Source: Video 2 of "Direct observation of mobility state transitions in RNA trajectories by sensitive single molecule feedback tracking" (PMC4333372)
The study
The authors build a light sheet microscope that reads a particle's 3D position from the shape of its astigmatic image and moves the sample stage along z in a feedback loop to keep one chosen particle near focus. They test it on beads, artificial membranes and RNA particles in living salivary gland nuclei of the midge Chironomus tentans.

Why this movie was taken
It is the test with single fluorophores, with no cells. Lipids each carrying one ATTO647 dye (POPE in the video legend; the main text says DPPE) sit sparsely in the membrane of a giant unilamellar vesicle made of DPPC and cholesterol (1:1). Bright spots in the raw camera image are dye signal plus noise. The blue circle probably marks the tracked particle, and the z bar (µm) probably the focal or stage position; neither is explained. The printed counter has no unit. A later part is a 3D plot (axes in µm): coloured lines are trajectories, the grey sphere is a vesicle shape fitted to all localizations. Acquired and displayed at 63 Hz; image field 40.96 µm wide.

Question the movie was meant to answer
Can a lipid with a single dye be followed in 3D on a vesicle, and how does it move?

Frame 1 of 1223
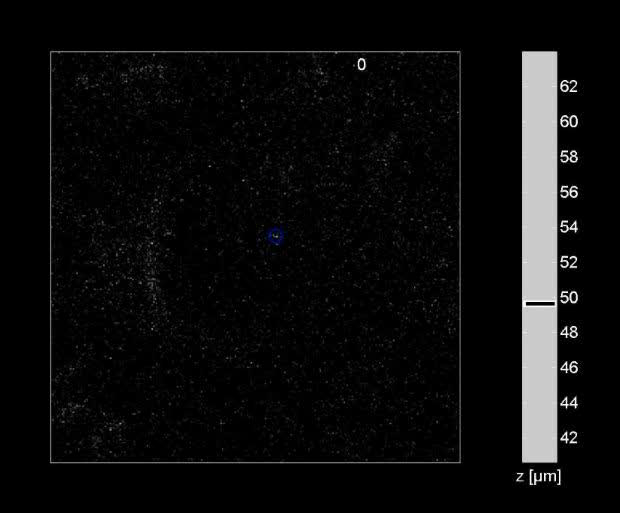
The system is a cell-free membrane: a giant vesicle whose bilayer is half DPPC and half cholesterol. DPPC alone would form a stiff gel at room temperature, but in other work cholesterol turns it into a liquid-ordered phase (DPPC with 30% cholesterol in PMC10257014), in which the chains stay extended and tightly packed yet lipids still exchange places with their neighbours. A labelled lipid should therefore wander randomly within its leaflet, driven by thermal motion and slowed by the crowded chains. Leaving the bilayer or flipping across it should be rare, so its path should trace the curved vesicle surface, including movement in z that would carry it out of focus. The experiment asks whether one dye gives enough photons, before it bleaches, to follow that path.

At the start, a lipid has probably just been selected: a small, weak signal, only a little brighter than the surrounding noise, sits inside the tracking circle, with z near 49.6 µm. The membrane carries so few dyes that it gives no closed outline. A diffuse, nearly straight band about 12 µm from the lipid could be membrane seen through blurred lipids, or background. A single frame cannot yet show motion or prove that the spot is one dye.

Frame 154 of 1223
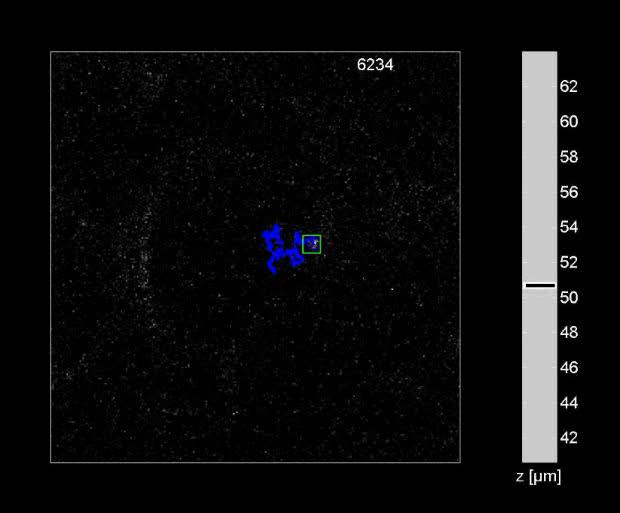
The labelled lipid is moving irregularly through the crowded bilayer, as expected for thermal lateral diffusion. It first lingers near its starting point, then shifts sideways and partly doubles back, ending about 4 µm away laterally. These reversals argue against a steady flow or simple vesicle drift. The counter advances in multiples of about 15.6, close to one camera period at 63 Hz, so it is probably in milliseconds and the interval about 6 s. Its lateral shifts give a diffusion coefficient near 0.9 µm²/s whether taken over a quarter second or over two seconds, as free diffusion predicts. This single-track value is compatible with a fluid membrane but too fast for a gel.

The z readout falls from 49.6 to about 48.6 µm, then climbs unevenly to 50.7 µm, probably as the lipid crosses curved membrane. Its dye still emits, but this cannot prove it is single.

The diffuse band persists through the interval as a nearly straight wall, and fainter bands meet it from the far side. It is therefore more likely membrane than background, perhaps where this vesicle is pressed against neighbours.

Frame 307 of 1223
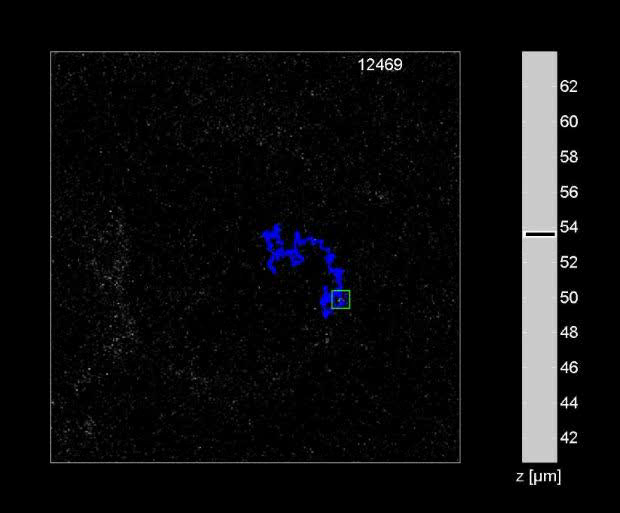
The tracked lipid keeps diffusing within the bilayer and now takes a longer excursion, ending about 6 µm laterally from its previous position. It makes successive steps of roughly 2 µm per second while z rises from 50.7 to about 53 µm, lingers as z slips back below 52, then partly doubles back laterally as z climbs to 53.6. This uneven pace is normal for a random walk and needs no trap or directed transport; the lateral steps give about 0.7 µm²/s. Coupled lateral and z movement is what an inclined membrane would produce.

Over the interval the diffuse signal closes into a faint ring roughly 23 µm across, and the lipid keeps to its edge. The bright band is the side of that ring away from the lipid. It moves outward as z rises and partly returns when z falls, so it is vesicle wall, and its flattened shape with bands branching outward suggests contact with neighbouring vesicles.

Other labelled lipids appear. One stays within about 2 µm for two seconds or more and is soon detected again close by, another keeps to the flattened wall, and one briefly lies on an outward-branching band, so mobile dyes mark both membranes.

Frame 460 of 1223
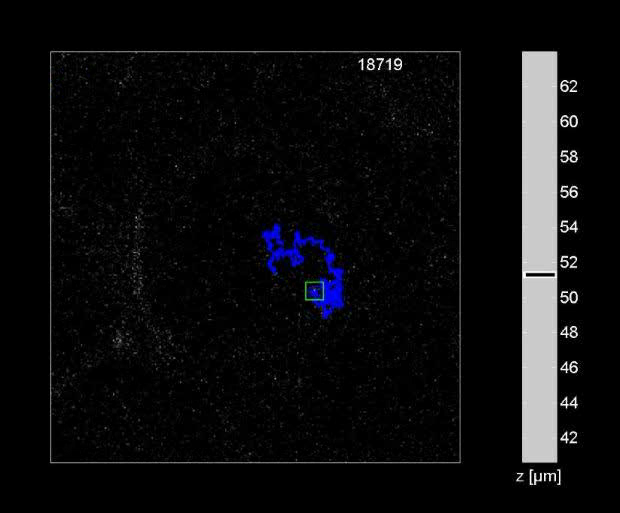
The tracked lipid is still diffusing but covers less membrane, revisiting and densely filling a patch about 3 µm across before moving past its edge. Its second-by-second lateral shifts suggest about 0.4 µm²/s here, against 0.7-0.9 before. A random walk of constant 0.7 µm²/s would give a value this low in a small share of 6 s stretches, so chance cannot be told from locally tighter packing, and the late exit argues against lasting confinement.

Over 6 s, z falls from 53.6 to 51.3 µm while the lipid shifts almost 3 µm laterally toward the flattened wall. That wall moves inward by nearly 2 µm, as expected for the opposite side of a vesicle whose cross-section narrows as the z readout falls.

Another labelled lipid, about 10 µm away, wanders for almost 4 s under several track names, so a renamed track need not be a new molecule. It is then lost as z approaches 51 µm, perhaps by defocus. A third spot, near the field corner and outside this vesicle, comes and goes over about 4.7 s and may be partly leaving the view. The tracked lipid outlasts both.

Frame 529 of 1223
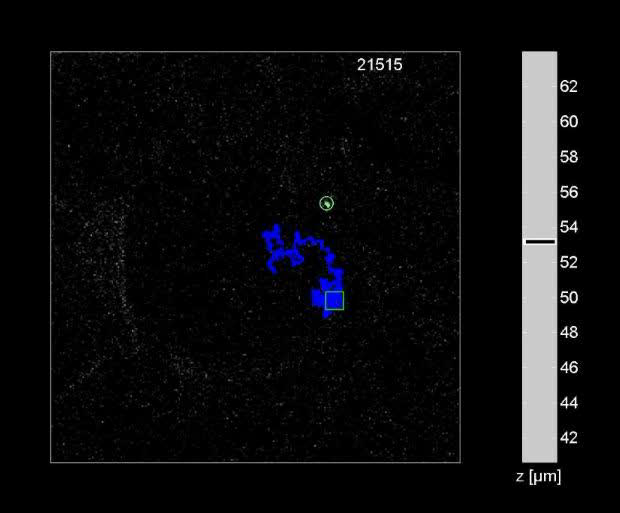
The tracked lipid first lingers in the bilayer, then takes one large excursion. For about 1.8 s it shifts by little more than 1 µm, with z rising only from 51.3 to 51.75 µm. Within the next half second it moves about 1.9 µm back over familiar ground while z climbs to about 53 µm. Such uneven steps still fit diffusion; so short a burst cannot show faster motion.

The opposite wall shifts outward meanwhile and now curves into a fainter lower arc. The span from that wall to the lipid widens from about 18 to 21 µm, as expected if the lipid moves from near one pole of the vesicle toward its equator; the sign of the z readout does not say which pole. The separate oblique band that meets the wall from outside is probably a neighbouring vesicle's membrane.

Another labelled lipid sharpens from a blurred patch as z rises and wanders within about 1-2 µm. Its track is renamed at the end, but the spot is then only about 0.4 µm from its last place, about 0.12 s earlier. It is almost certainly the same molecule, so lost tracks need not mean bleaching.

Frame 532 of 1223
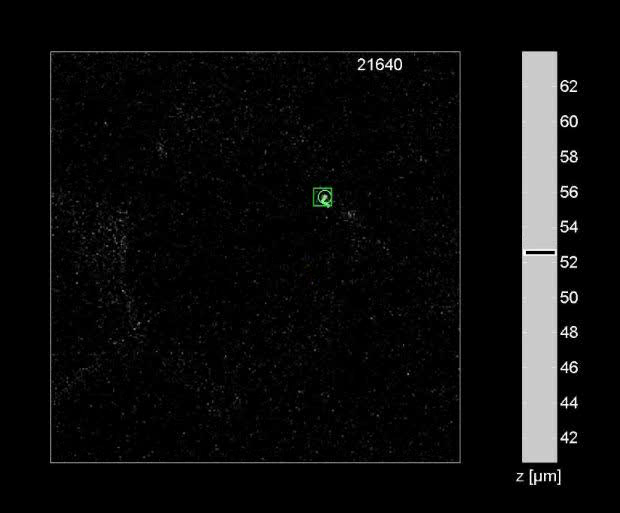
The first lipid's track has ended after roughly 21 s, and feedback has passed to a second labelled lipid almost 10 µm away, so this jump is a change of target and not diffusion. At the start, the first lipid's last position is boxed but has no detection circle. By the end, 125 ms later, its track is gone and no compact signal remains there. Its dye may have bleached, gone briefly dark or slipped out of focus. Abrupt loss fits a single dye but does not prove it, since the drawn track hid its final brightness.

The second lipid was already detected and still emits. It shifts about 0.7 µm laterally, an ordinary step for a lipid diffusing at about 1 µm²/s. The fall in z from about 53.2 to 52.6 µm probably shows the stage refocusing on this lipid, so it should not be counted as membrane movement. The vesicle rim scarcely changes.

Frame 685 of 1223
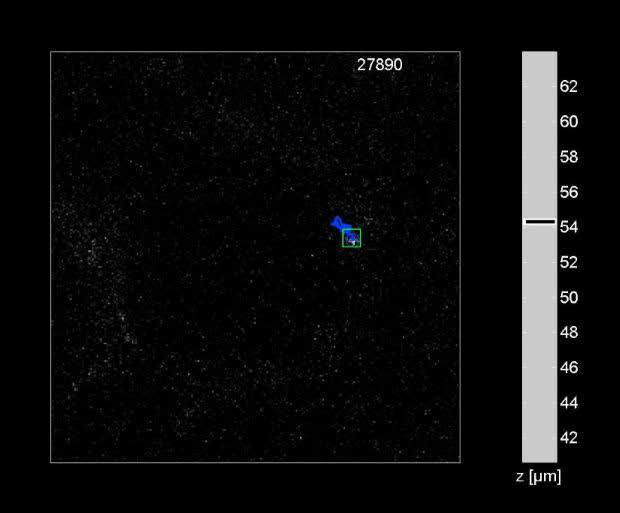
The second labelled lipid keeps diffusing in this part of the membrane and is probably followed as one molecule for about 6 s. The drawn track is renamed at least three times, yet a compact signal stays at the target almost throughout. Across each renaming it shifts by 1 µm or less in about 0.12 s, within the range of its ordinary steps. With so few lipids detected, a neighbour taking over so closely each time is unlikely, though not excluded. Its lateral shifts give roughly 0.5 µm²/s, and less over the last 2 s.

The first lipid was probably not bleached. About 0.25 s after its last boxed position, a compact spot is detected within about 0.5 µm of it, and only a blurred patch remains there as z falls further. Defocus by the refocusing stage, perhaps with a brief dark spell, fits this better.

The z readout falls to 51.0 µm, then rises about 2 µm in 0.6 s, starting before the track is renamed, so it need not mean a new molecule. As z reaches 54.3 µm, the target lies farther outward and the opposite wall recedes, widening their separation from about 18 to 23 µm, so the lipid is moving toward a wider section. Another lipid near that wall disappears during the rise, so defocus is as likely as bleaching.

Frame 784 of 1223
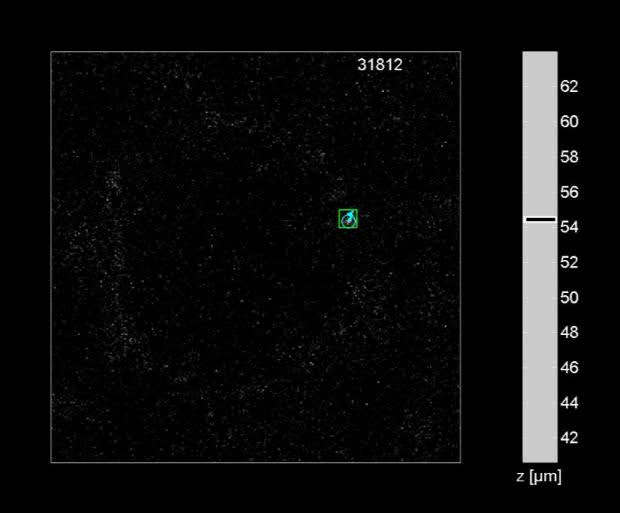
Labelled lipids now mark the vesicle wall around much of one cross-section. When z reaches about 56 µm, the target and several other labelled lipids lie on a ring that coincides with the diffuse rim, the strongest sign yet that the band is this vesicle's membrane. The free part of the ring fits a circle about 28 µm across, while the side against the neighbouring vesicles is flattened, leaving the section about 25 µm wide there. The fitted circle widens from about 26 to 28 µm as z goes from 54.3 to about 56 µm, so the equator has not been reached and the vesicle must be larger.

The target lipid first shifts about 0.9 µm laterally while z slips to 53.6, then partly doubles back as z climbs, compatible with continued diffusion at about 0.5 µm²/s. After that, the track is renamed at least three times in about 2 s, but a compact spot stays at the target and each renaming spans 1 µm or less. The rise to the highest point, and the shift of over 2 µm back to z 54.4, are therefore probably one lipid's movement. As z falls, the other lipids are no longer detected, again probably through defocus.

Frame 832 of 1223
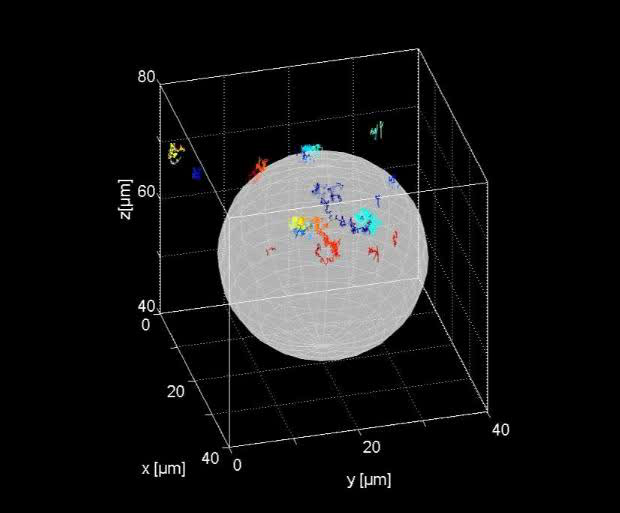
The labelled lipids keep close to one curved bilayer while wandering within it, as lateral diffusion without ready escape predicts. No new motion is recorded here: the live record stops at about 32 s, and the assembled 3D trajectories replace it. Most form tangled patches about 1-4 µm across, some linked by longer runs, and several lie right at the edge of a fitted sphere about 31 µm in diameter. That exceeds the 28 µm ring, as expected for a section short of the equator. One viewpoint cannot test depth, and the sphere is itself a fit.

The visible tracks crowd the upper part of the vesicle. The first lipid's path can be recognised, starting near the upper pole and running down the side, although the live z readout rose along it. The readout therefore seems to run opposite to the plot's z axis, as a rising stage would lower the focus through the vesicle, and the section widened as lipids moved from the pole toward the equator. Membrane below was never brought into focus, so it is unsampled and not empty.

Three short track groups lie at least 5 µm outside the sphere. One sits where the oblique band ran, so it is probably in a neighbouring vesicle's membrane.

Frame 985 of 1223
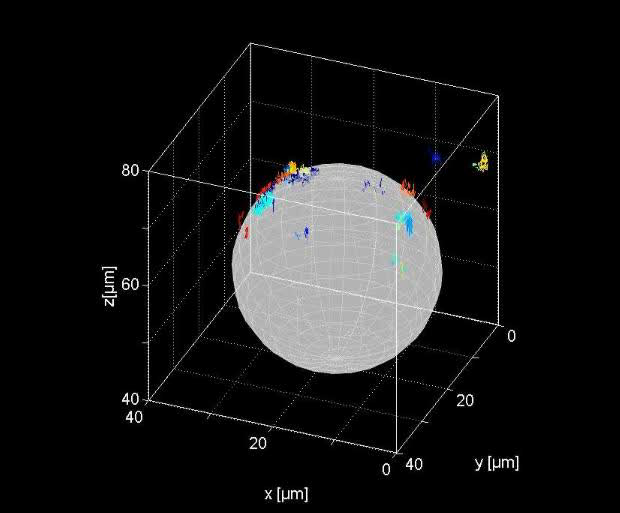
The labelled lipids now look confined to a single curved sheet, as expected if they diffuse within one bilayer and rarely leave it. The assembled record gains no new motion here, but turning it supplies the depth that one viewpoint could not. The large tangled patches seen earlier almost face-on collapse, when seen edge-on, into a narrow band following the fitted sphere's edge. Lipids tracked on the opposite flank also follow that edge. The sphere was fitted to these localizations, so the thinness of the band is better evidence than the match itself.

Many tracks bristle by roughly 1-2 µm along z, even where the membrane slopes. This is probably z-localization error, not lipids leaving the bilayer, so lateral shifts give the safer diffusion estimates.

Tracks stay on the upper part of the vesicle from every side shown. The three outlying groups are truly off this vesicle, although one now overlaps it in projection. Neighbouring vesicles, which the live record showed pressed against this one, are their likely home.

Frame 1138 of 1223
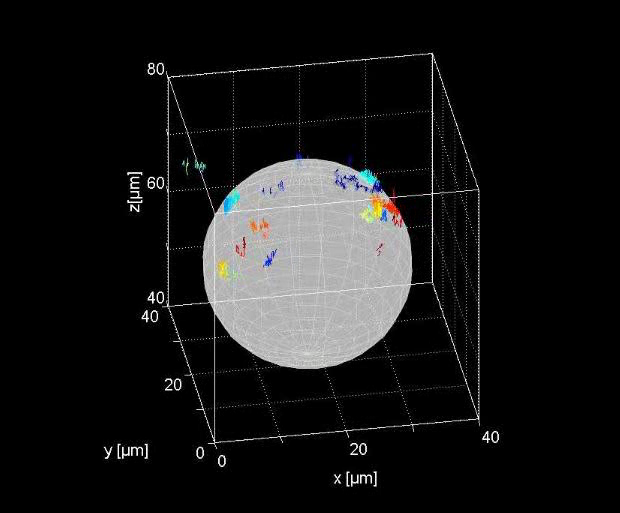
The lipids themselves add no new motion here, but turning their record through more than a third of a turn strengthens the case for diffusion confined to one bilayer. Lipids on one flank trace looping patches roughly 2-4 µm across when seen face-on. The densest of these patches narrows and lies flush with the fitted sphere once it reaches the edge, so its lipids spread along the membrane and not through it.

The fine strokes stay parallel to z from every side, whatever the local slope, and also mark a group off the vesicle. That favours z-localization error over lipids leaving the bilayer.

That off-vesicle group, the one on the oblique band of the live record, now stands about 6 µm clear of the sphere, while the other two cross in front of it. Its lipids therefore belong probably to a neighbouring vesicle; for the other two, debris is still possible. The vesicle's lower half remains untracked; tracks that vanish behind the opaque sphere are merely hidden.

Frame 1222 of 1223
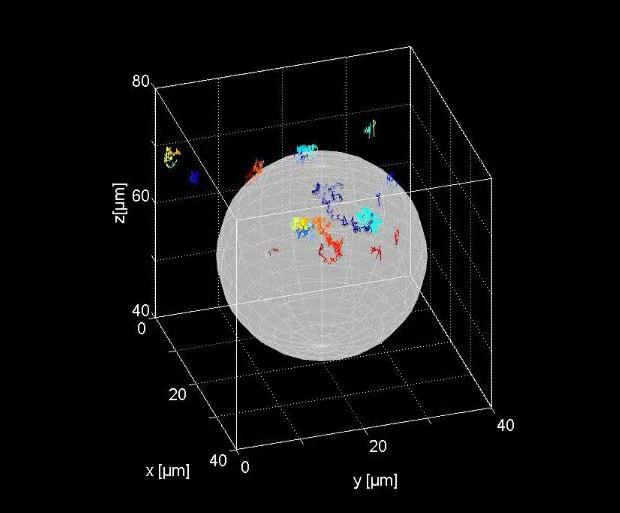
No new lipid motion is added as the turning view completes the 3D record, and it still fits random lateral diffusion in one fluid bilayer. A broad patch of membrane, now seen almost face-on, holds compact tangles, a loop about 4 µm wide and a winding run about 10 µm long, which matches the first lipid's live path. The loop lies where the second lipid was followed near the end of the live record. These tracks share no heading and some overlap, so they suggest neither flow nor a common barrier. Compact tangles may simply be shorter or less far-ranging random walks. On another flank, tracks that looked spread out face-on now lie flush with the fitted sphere's edge, again supporting confinement to the membrane.

All three outlying groups now stand clear of the sphere together, about 6-12 µm from its surface in 3D. The largest spans 2-3 µm, which favours mobile lipids in a neighbouring membrane over stuck debris.

Dye-labelled lipids can therefore be followed in 3D, though only the upper vesicle was sampled and renamed tracks must be joined by inference.

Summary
Dye-labelled lipids wander laterally in a cholesterol-rich bilayer. Cholesterol probably keeps DPPC packed yet fluid, so thermal motion carries lipids along the curved wall and through z. Times assume the printed counter is in milliseconds. From 0 to about 21 s, one lipid made irregular, reversing excursions, including a longer run around 6-12 s and dense revisiting of a 3 µm patch before about 19 s. Its lateral shifts give about 0.7 µm²/s overall, nearly the same over 0.1 and 1 s, as free diffusion predicts. Feedback then moved to another lipid almost 10 µm away. A spot reappeared briefly where the first was lost, so defocus or a dark spell fits better than bleaching. From about 21 to 32 s, the target was probably one lipid under several track names, moving at about 0.5 µm²/s. Near 31 s, several lipids marked a ring about 28 µm across, flattened where neighbouring vesicles press against it. The remaining frames add no motion: they turn the assembled tracks around a fitted sphere about 31 µm wide. Most tracks lie along its upper part, and the live z readout runs opposite to the plot's z axis.

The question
The movie answers partly. Sparse labelled lipids can be followed in 3D: one track lasts about 21 s as z changes by more than 4 µm (frames 1-529), and the rotating record places most tracks in one curved sheet (frames 832-1222). The lipids move irregularly and reverse, as lateral diffusion in a fluid bilayer predicts, with no common flow. Single-dye identity is not proven: no brightness trace is shown, and the one sudden loss (frames 529-532) was followed by a spot at the same place. My diffusion values come from single tracks projected onto the image plane, later tracks are joined by inference, and the sphere was fitted to the same localizations.

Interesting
1. The first lipid alternated between densely revisited patches and longer excursions, with about 0.4 µm²/s in the dense stretch against 0.7-0.9 earlier. This could reflect locally tighter packing, but a constant random walk sometimes gives such a stretch, so confidence is low. Comparing many tracks with simulated random walks on a sphere, and repeating with other cholesterol fractions or temperatures, would test it.

2. After about 21 s, each renamed track began within about 1 µm of the last, within about 0.12 s, with a spot at the target almost throughout. One lipid with interrupted bookkeeping or brief blinking is more likely than replacement by neighbours; confidence is moderate. Intensity traces and lower label density would separate them.

3. Three track groups lie about 6-12 µm off the vesicle, the largest spanning 2-3 µm. One lies on a band that joins the flattened wall from outside, so lipids of neighbouring vesicles are likely; for the others drifting debris is possible. The flattened wall may be an adhesion zone. A second membrane dye would outline the neighbours, and bleaching a patch would test whether their lipids are mobile and whether lipids cross the contact.

